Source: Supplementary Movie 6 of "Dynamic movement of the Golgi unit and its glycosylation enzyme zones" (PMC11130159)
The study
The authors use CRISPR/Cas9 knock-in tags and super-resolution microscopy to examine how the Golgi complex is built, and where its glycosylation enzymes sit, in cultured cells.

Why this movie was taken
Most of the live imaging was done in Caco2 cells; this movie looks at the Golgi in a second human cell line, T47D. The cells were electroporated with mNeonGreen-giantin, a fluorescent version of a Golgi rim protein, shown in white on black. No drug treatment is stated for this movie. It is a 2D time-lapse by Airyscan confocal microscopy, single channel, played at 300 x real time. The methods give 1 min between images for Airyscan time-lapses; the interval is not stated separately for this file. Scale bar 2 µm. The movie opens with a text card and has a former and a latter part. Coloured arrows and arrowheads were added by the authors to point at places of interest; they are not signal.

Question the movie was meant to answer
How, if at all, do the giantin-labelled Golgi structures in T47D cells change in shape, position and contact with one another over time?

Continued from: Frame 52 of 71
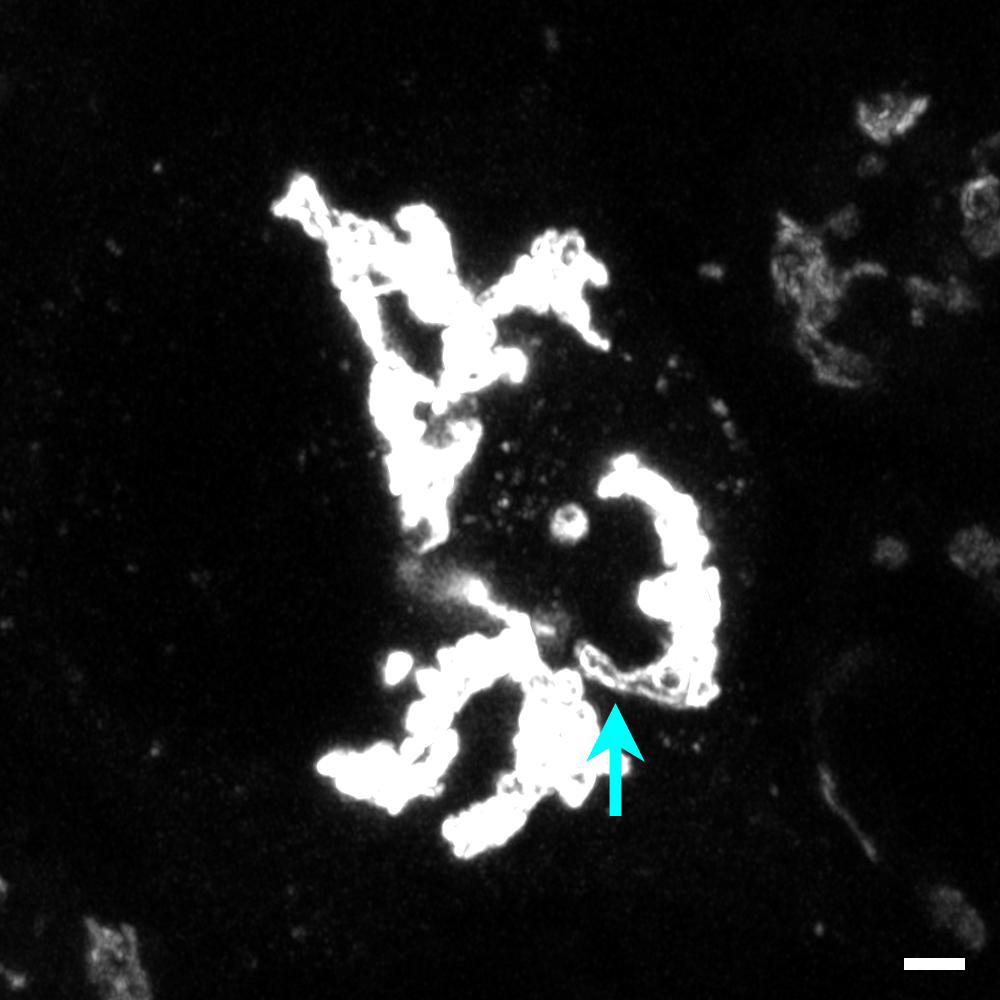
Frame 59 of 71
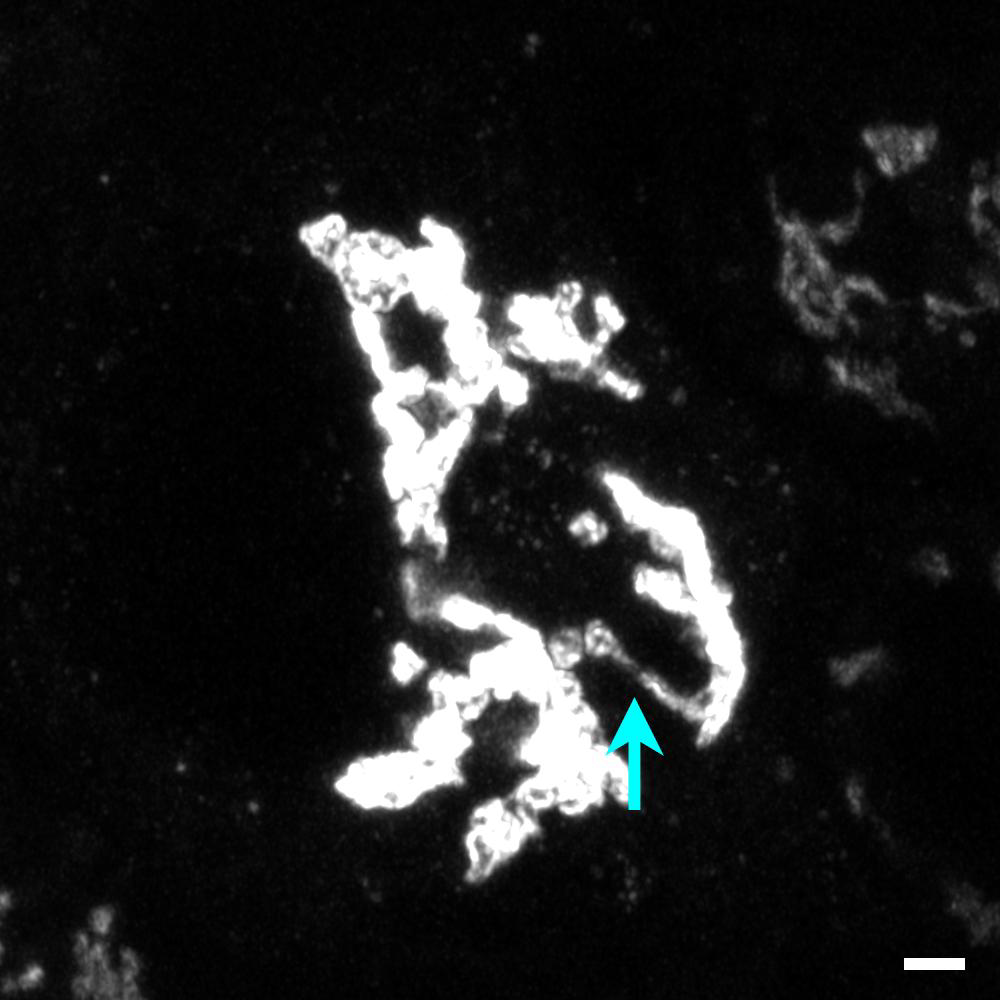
The arm of the crescent-shaped Golgi body is being drawn into a bulb on a thin neck, which is how separation would be expected to begin, though it has not divided. For about three minutes its paired giantin outlines stay distinct, and the tip first touches the lower body, then draws slightly away. At about four minutes a waist appears behind the tip, where an arm roughly 1 µm wide narrows to less than half of that, while the stretch nearer the crescent keeps its paired rims for a time. The tip rounds up, lengthens, and by the last minute is a ring about 1 µm wide. Pull along microtubules and membrane tension could narrow a cisterna this way, but tilting to edge-on would also merge the rims. The strand is unbroken. The bulb now lies beside a small ring next to the lower body, a thin dark line between them; the ring sharpened from haze, so new contact is uncertain.

Other links are labile too: the lower body's stalk tip appears isolated midway, then rejoins, and the crescent's inner prong extends and shortens within minutes. The free ring remains undocked.

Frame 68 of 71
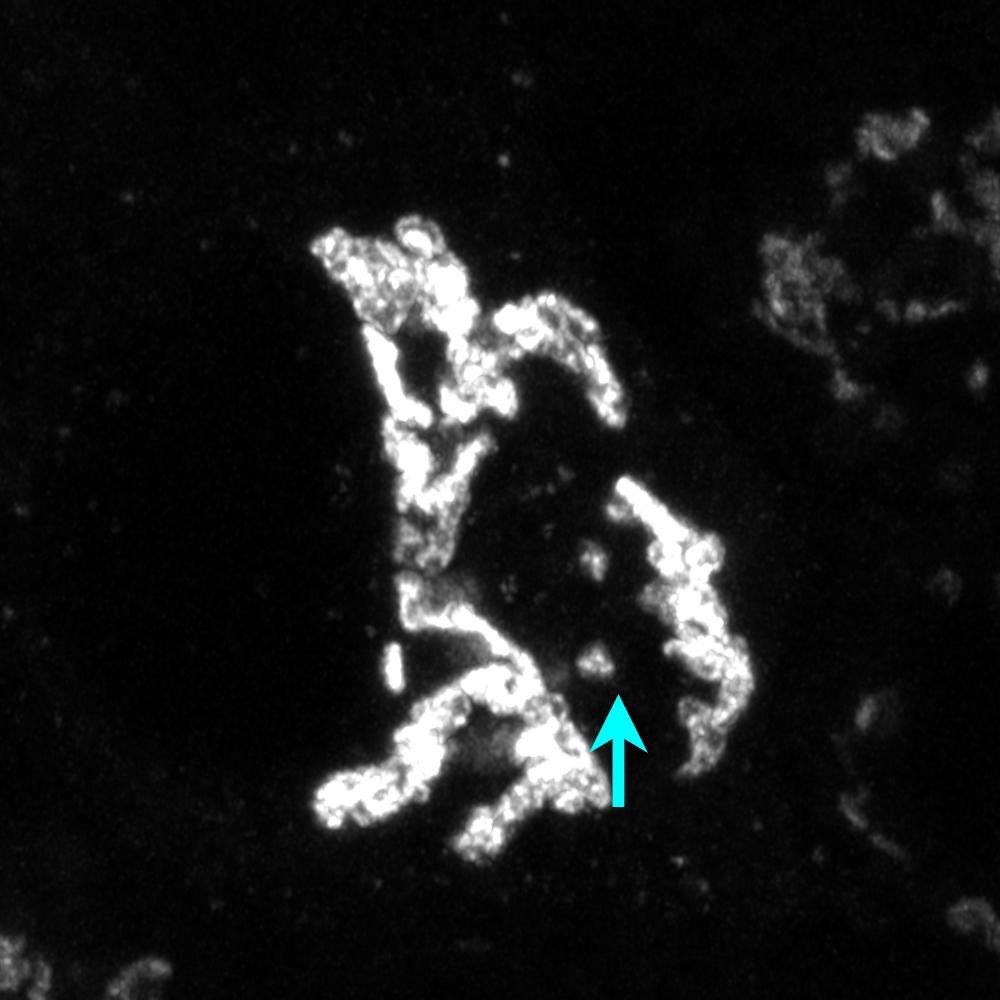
The Golgi arm now divides, leaving its bulb as a free unit, the clearest separation so far. For about four minutes the strand stays thin but holds, while the outlines of the bulb and the small ring beside the lower body run together. Within the next minute it breaks: the crescent keeps a stump, and the distal piece has a tapered end facing it across a gap of about 0.6 µm. The stump then folds back toward the crescent, and the piece shortens to a rod and rounds into a spot about 1.2 µm wide, widening the gap to about 1.7 µm over four more minutes. This fits cutting of a membrane neck, perhaps by BARS, which cleaves links between stacks in other cells (PMC9263219) but is unlabelled here. Motor pull or membrane tension may contribute, but so gradual a withdrawal does not show elastic recoil. Both ends stay sharp, arguing against focal drift, though the signal dims overall and could hide a very thin tether.

The neighbouring ring fades to haze, so the bulb's lasting docking is unsupported. With less saturation, the crescent resolves into small giantin loops, suggesting it is built of many rimmed elements. The upper-right cluster extends into a curved arm.

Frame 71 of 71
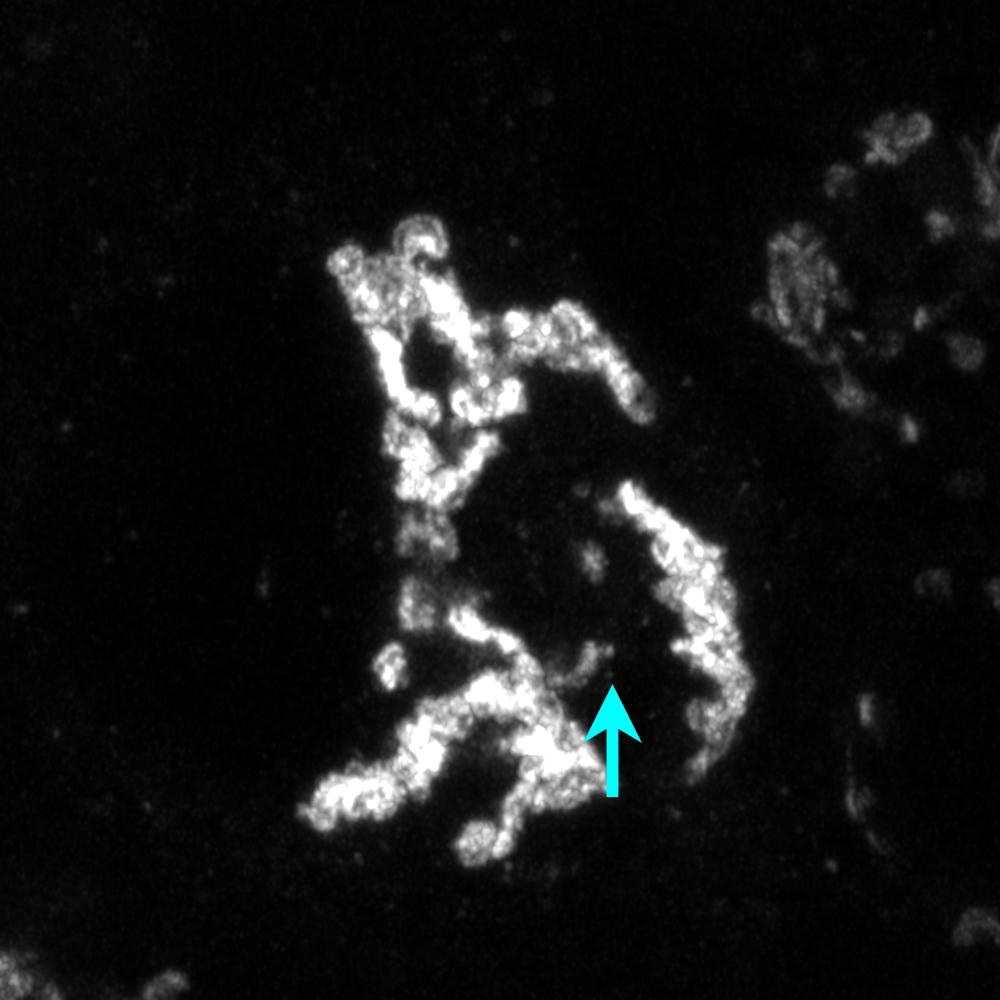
The released Golgi unit stays nearly 2 µm from the crescent that shed it and now seems to reach toward the lower body, so separation may be followed by renewed contact with the body its tip touched before dividing. The compact spot elongates within a minute. A faint giantin structure then fills the roughly 0.5 µm gap to the lower body, still marked off from the unit by a thin dark line, and by the last frame the unit is a thin, bent process leading to it. Tethering by golgins and motor pull could do this, but the strand is dim and might belong to the neighbouring ring returning to focus, so fusion is not shown.

The corner at the end of the lower body's stalk becomes a faint patch beyond a gap. That resembles detachment, but the adjoining tip of the upper body dims too, so tilt out of plane is as likely. The free rod nearby opens into a ring, supporting a disc-like cisterna seen edge-on, then face-on. One lower arm rounds into a knob on a narrower neck, possibly an early step toward another separation, but it remains attached.

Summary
In T47D cells the Golgi exists as several bodies built from small elements, with giantin marking cisternal rims. These elements exchange contacts over minutes, probably through golgin tethering, membrane fusion or fission, and motor pull along microtubules. Times assume 1 min per image and count from the first view examined in each part.

In the former part, one body met a small free element with a tapering tip at about 6 min and held it as a loop on a neck. The element's loop then narrowed, its neck broadened, and it became indistinguishable from its host (by 30 min). Two adjacent loops on the largest body also merged into one outline by about 9 min. Meanwhile, the rim around an opening in that body parted at about 11 min and appeared closed again by 30 min, although focus had shifted.

In the latter part, a crescent-shaped body's arm formed a waist at about 4 min and thinned into a bulb on a strand. The strand broke between 11 and 12 min, and both ends withdrew over several minutes. By 19 min, the freed unit appeared to reach toward the lower body, which its tip had touched earlier.

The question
The movie answers partly. Giantin-labelled units change shape, shift, gain contacts and lose them within minutes, so they are not fixed parts of one ribbon. Separation is clearest: the necked arm in frame 59 has divided by frame 68, and both ends stay sharp. Attachment followed by probable fusion is well supported by frames 16–41, ending with the compact oval in frame 41. Detachment is weaker: the rim parts by frame 24, but its closure coincides with a focal shift. Final contact with the lower body in frame 71 is uncertain. One plane and one rim marker cannot prove membrane or lumenal continuity, and few events were followed. Introduced giantin may itself bias the result: in HeLa cells, giantin depletion increased connections between stacks (PMC6732663), so extra giantin could favour separate units.

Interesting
First, loops and free rings about 1 µm wide recur in both parts, and the separated bulb is close to that size. Giantin rings of single mini-stacks in nocodazole-treated HeLa cells average 0.95 µm (PMC6294550), so this could reflect a basic Golgi unit. Confidence is moderate, since a swollen vesicular cisterna could look similar. Volumetric imaging with cis and trans markers, plus correlative electron microscopy, would show whether each is a whole stack.

Second, the arm narrowed at one local waist before it broke, while the stump beside it stayed broad, and the two ends then withdrew gradually. This suggests a localised membrane neck was cut. Confidence is moderate for cutting and low for tension, since one image per minute cannot capture fast recoil. Faster 3D imaging with labelled microtubules, acute dynein or kinesin inhibition, and BARS or dynamin depletion would test it.

Third, the bodies surround a zone of giantin puncta, where a small ring stayed undocked for many minutes. Nearness to other units may be insufficient for docking, and the zone may contain the centrosome. Confidence is low. Labelling centrosomes and microtubules, tracking rings in 3D, and depleting GRASPs or GM130 would test it.

